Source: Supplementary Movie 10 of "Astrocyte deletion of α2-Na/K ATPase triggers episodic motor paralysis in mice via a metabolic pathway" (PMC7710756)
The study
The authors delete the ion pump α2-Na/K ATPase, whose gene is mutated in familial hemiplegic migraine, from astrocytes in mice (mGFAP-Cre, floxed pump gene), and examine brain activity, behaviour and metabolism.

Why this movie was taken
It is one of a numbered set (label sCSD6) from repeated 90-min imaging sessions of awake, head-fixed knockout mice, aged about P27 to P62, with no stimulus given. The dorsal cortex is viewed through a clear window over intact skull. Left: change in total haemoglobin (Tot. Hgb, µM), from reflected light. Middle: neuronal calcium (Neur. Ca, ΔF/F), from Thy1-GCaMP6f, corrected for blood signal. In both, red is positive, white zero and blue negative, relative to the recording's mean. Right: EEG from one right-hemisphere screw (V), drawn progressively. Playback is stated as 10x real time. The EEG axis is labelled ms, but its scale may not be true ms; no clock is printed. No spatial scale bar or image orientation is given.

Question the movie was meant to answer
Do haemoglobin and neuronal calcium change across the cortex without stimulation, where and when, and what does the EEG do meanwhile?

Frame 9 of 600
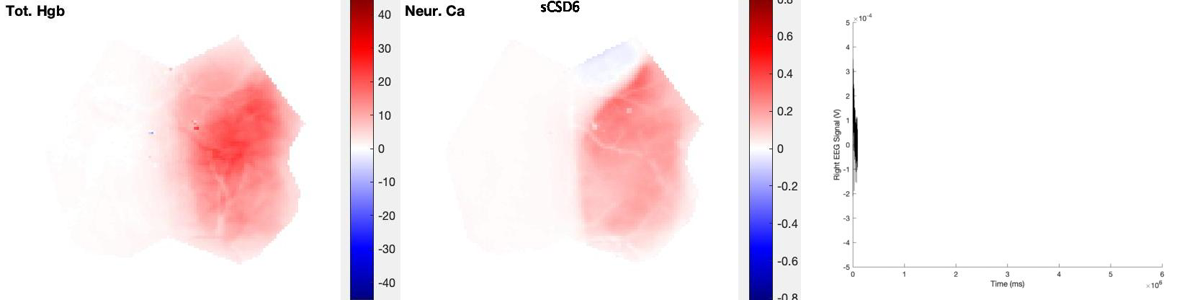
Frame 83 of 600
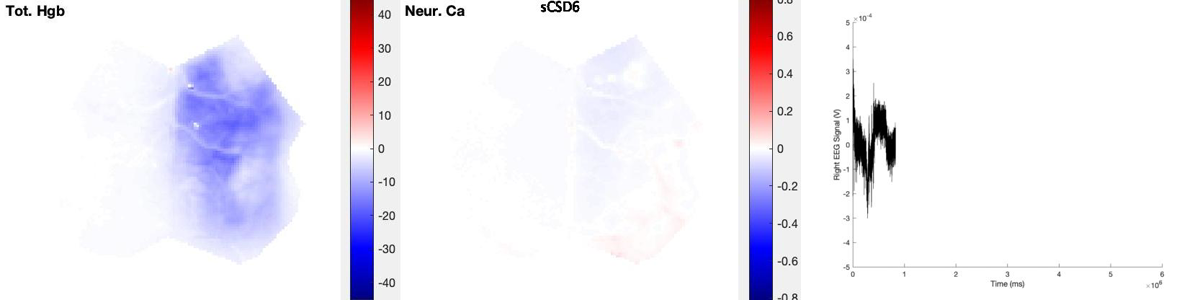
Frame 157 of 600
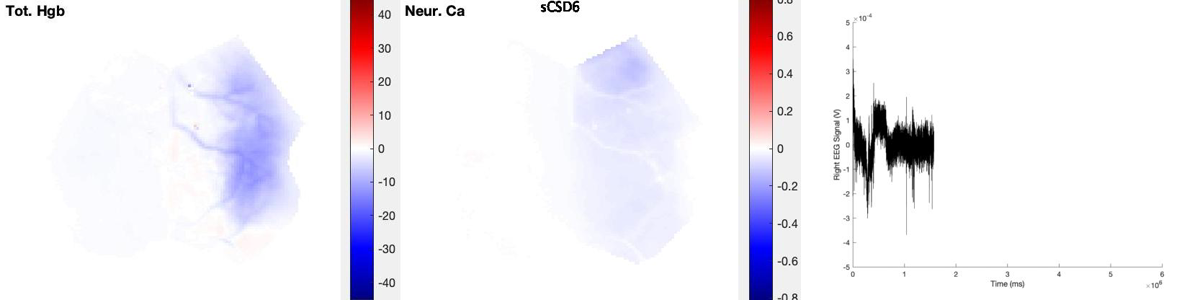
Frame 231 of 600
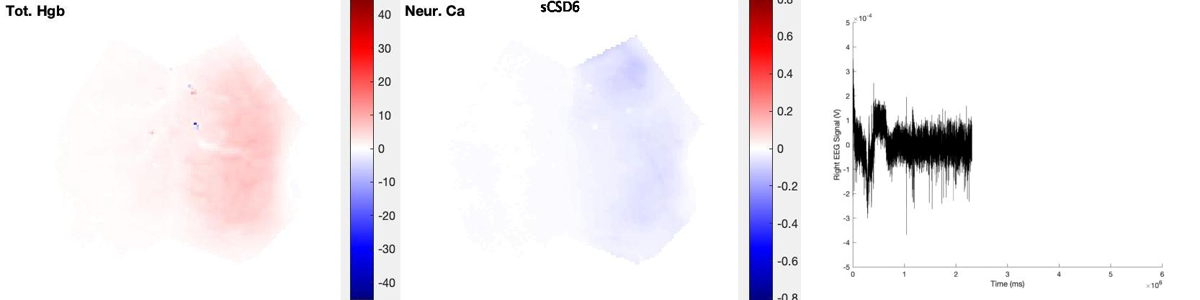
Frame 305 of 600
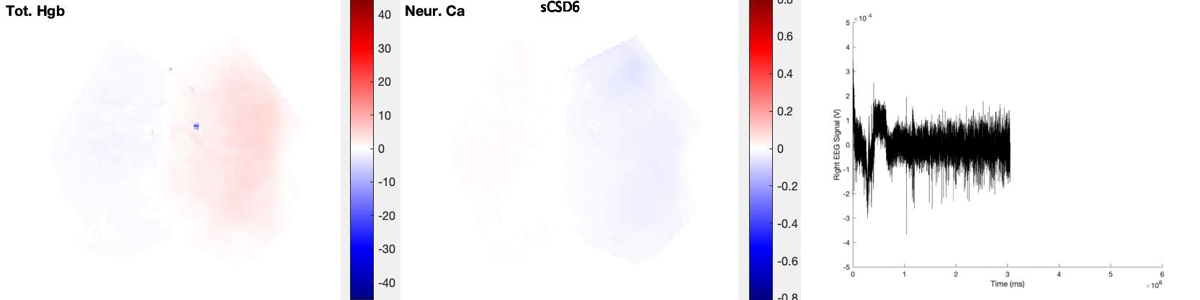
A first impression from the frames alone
Blood-volume fall and refill seem to follow vascular territory rather than the calcium front. The calcium front ends in the patch at one end. Depletion instead starts as a strip beside the midline away from the patch (frame 42), with a fairly abrupt border against still-filled lateral tissue, and fills the medial strip by frame 59. Refilling repeats this split: medial tissue is near its mean by frames 127-143 while lateral cortex is still depleted. Inference: arterial territories, perhaps anterior versus middle cerebral, or local arteriole properties set the timing of constriction, so it is not a fixed delay after depolarization. Earlier passage of the wave through tissue before the recording starts could still explain part of the order.

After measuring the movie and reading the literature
Midline cortex reaches its blood-volume low early
After spontaneous spreading depression in mice lacking an astrocyte ion pump, cortex beside the midline reached its lowest blood volume before the side of the same hemisphere in all six events measured, even where the calcium wave arrived there later, but whether arteries cause this was not testable.

Two tests the claim needs could not be run. No artery map or watershed can be drawn on these movies, and control mice gave no spontaneous events. So the proposed cause, arterial territory, is untested, as is any link to the mutation.

The observation itself holds. Spreading depression is a slow wave of depolarization that changes local blood volume. In sCSD6, decoded from the colour bars, medial posterior cortex crosses zero at frame 35, bottoms at 57 and half-refills at 80; lateral cortex does so at 56, 114 and 163. All 44 pixel rows agree on this order. The border is steep but graded.

An earlier medial trough appears in 6 of 6 events from three mice, three of those events being from one mouse, and an earlier refill in all 5 events where refill was filmed. sCSD6 begins mid-wave, but other movies show the wave arrive. In sCSD7 calcium reaches the medial strip about 23 s later than lateral cortex, yet blood volume there bottoms about 39 s earlier and half-refills about 70 s earlier. The calcium-to-trough delay is shorter medially in 4 of 4 movies with calcium arrival: 63 vs 131 s in sCSD7, 53 vs at least 107 s in sCSD5, and about 50-60 vs 63-72 s in sCSD3 and sCSD4, whose waves run front to back. A constant delay is refuted for these events.

The start of the fall is another matter. In sCSD5 it is lateral-first and calcium onset explains 83% of it; sCSD3 is about equal; steepest-fall time is medial-late in sCSD5 and sCSD7. Fall time also follows calcium recovery (0.62-0.87). The first reader's claim that the fall ignores the wave is therefore too broad; trough and refill fit it, the onset does not.

The cause is open. Arterial supply fits a strip along the midline, but so may cortical area, veins or arteriole tone. Medial calcium was weaker in sCSD3 and sCSD4, so local wave strength may contribute.

The authors' own Supp. Fig. 8h plots sCSD7 along the medial-lateral axis, where the blue band is skewed against the calcium plot, and Fig. 3d and Supp. Fig. 7 show the early medial blue. They fit only the peak and call the signals time-locked. Fig. 2's control plots average over x. Among papers opened, PMC7393358 comes nearest, raising vessel orientation and disturbed coupling without measuring this.

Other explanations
1. Wave had already passed medial tissue before filming. Against: in sCSD7 and sCSD5, which show arrival, medial calcium is later. Under 5%, assuming sCSD6 took the same path as sCSD7.
2. Hb fall tied to calcium recovery. Half-fall correlates with calcium half-decay at 0.71, 0.87, 0.62 (sCSD6, 7, 5) and zero crossing at 0.50, 0.79, 0.81; nadir in sCSD6/7 only 0.16/0.22, sCSD5 0.53 (truncated); refill -0.06/0.06. It may well pace the fall (about 40%), not the trough and refill. Blood residue in GCaMP decay is possible.
3. Response strength: lateral hyperaemia is larger (24 vs 14 uM, mid-hemisphere sCSD6) and medial calcium weaker. For: a bigger event may take longer. Against: the medial trough is as deep as or deeper than the lateral one posteriorly in sCSD5, 6, 7. About 25% as main cause.
4. Cortical area (retrosplenial/medial motor vs lateral sensory): not excluded, about 25%.
5. Venous drainage or arteriole tone: not excluded, about 15-20%. Vessels crossing the strip keep late lateral timing, as veins would.
6. Artefact (midline scatter, global regression, colour scale): medial amplitude is large, whole-window mean swings -6.6 to +7.4 uM, decoded values stay within the bars. Under 5%.

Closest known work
Nearest opened: PMC7710756 (source, passages and figures): same events, plotted for sCSD7 along x, described as time-locked. Left as new: the measured medial-lateral difference in trough and refill across six events, and its mismatch with calcium arrival.
PMC7393358 (opened, passages): laser speckle of induced waves in mice; suggests cytoarchitecture and vessel orientation shape propagation, assumes electrical and blood waves travel alike, asks for tests of disturbed coupling. Same: heterogeneous waves. Differs: no calcium map, propagation angle rather than trough/refill time.
PMC10454766 (opened, passages): multiphasic flow in mice in one central ROI; no regional map.
PMC9714680, PMC9012276 (not opened, openings only): vascular responses to spreading depolarization; no such pattern in the openings.
Recalled, not found or tested: Brennan et al. 2007, "Distinct vascular conduction with cortical spreading depression"; a title search did not return it.

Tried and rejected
Steepest-fall time: rejected as unstable because lateral traces fall in two phases; taken at face value it is medial-late in 89% of rows in sCSD7 and 86% in sCSD5, which speaks against a medial-first fall. Fixed calcium-to-nadir delay: rejected in 4 of 4 movies. Pre-recording passage: rejected with sCSD7 and sCSD5. Azygos-artery effect on the other hemisphere: Hb fades smoothly from the midline, as scatter would give; not claimed. Row-wise vein test: crashed, not run. sCSD6 calcium onset is cut off by the file start, so its delays are not used. Calcium is not available in sCSD2. The sCSD1 movie was not opened (limit of five).

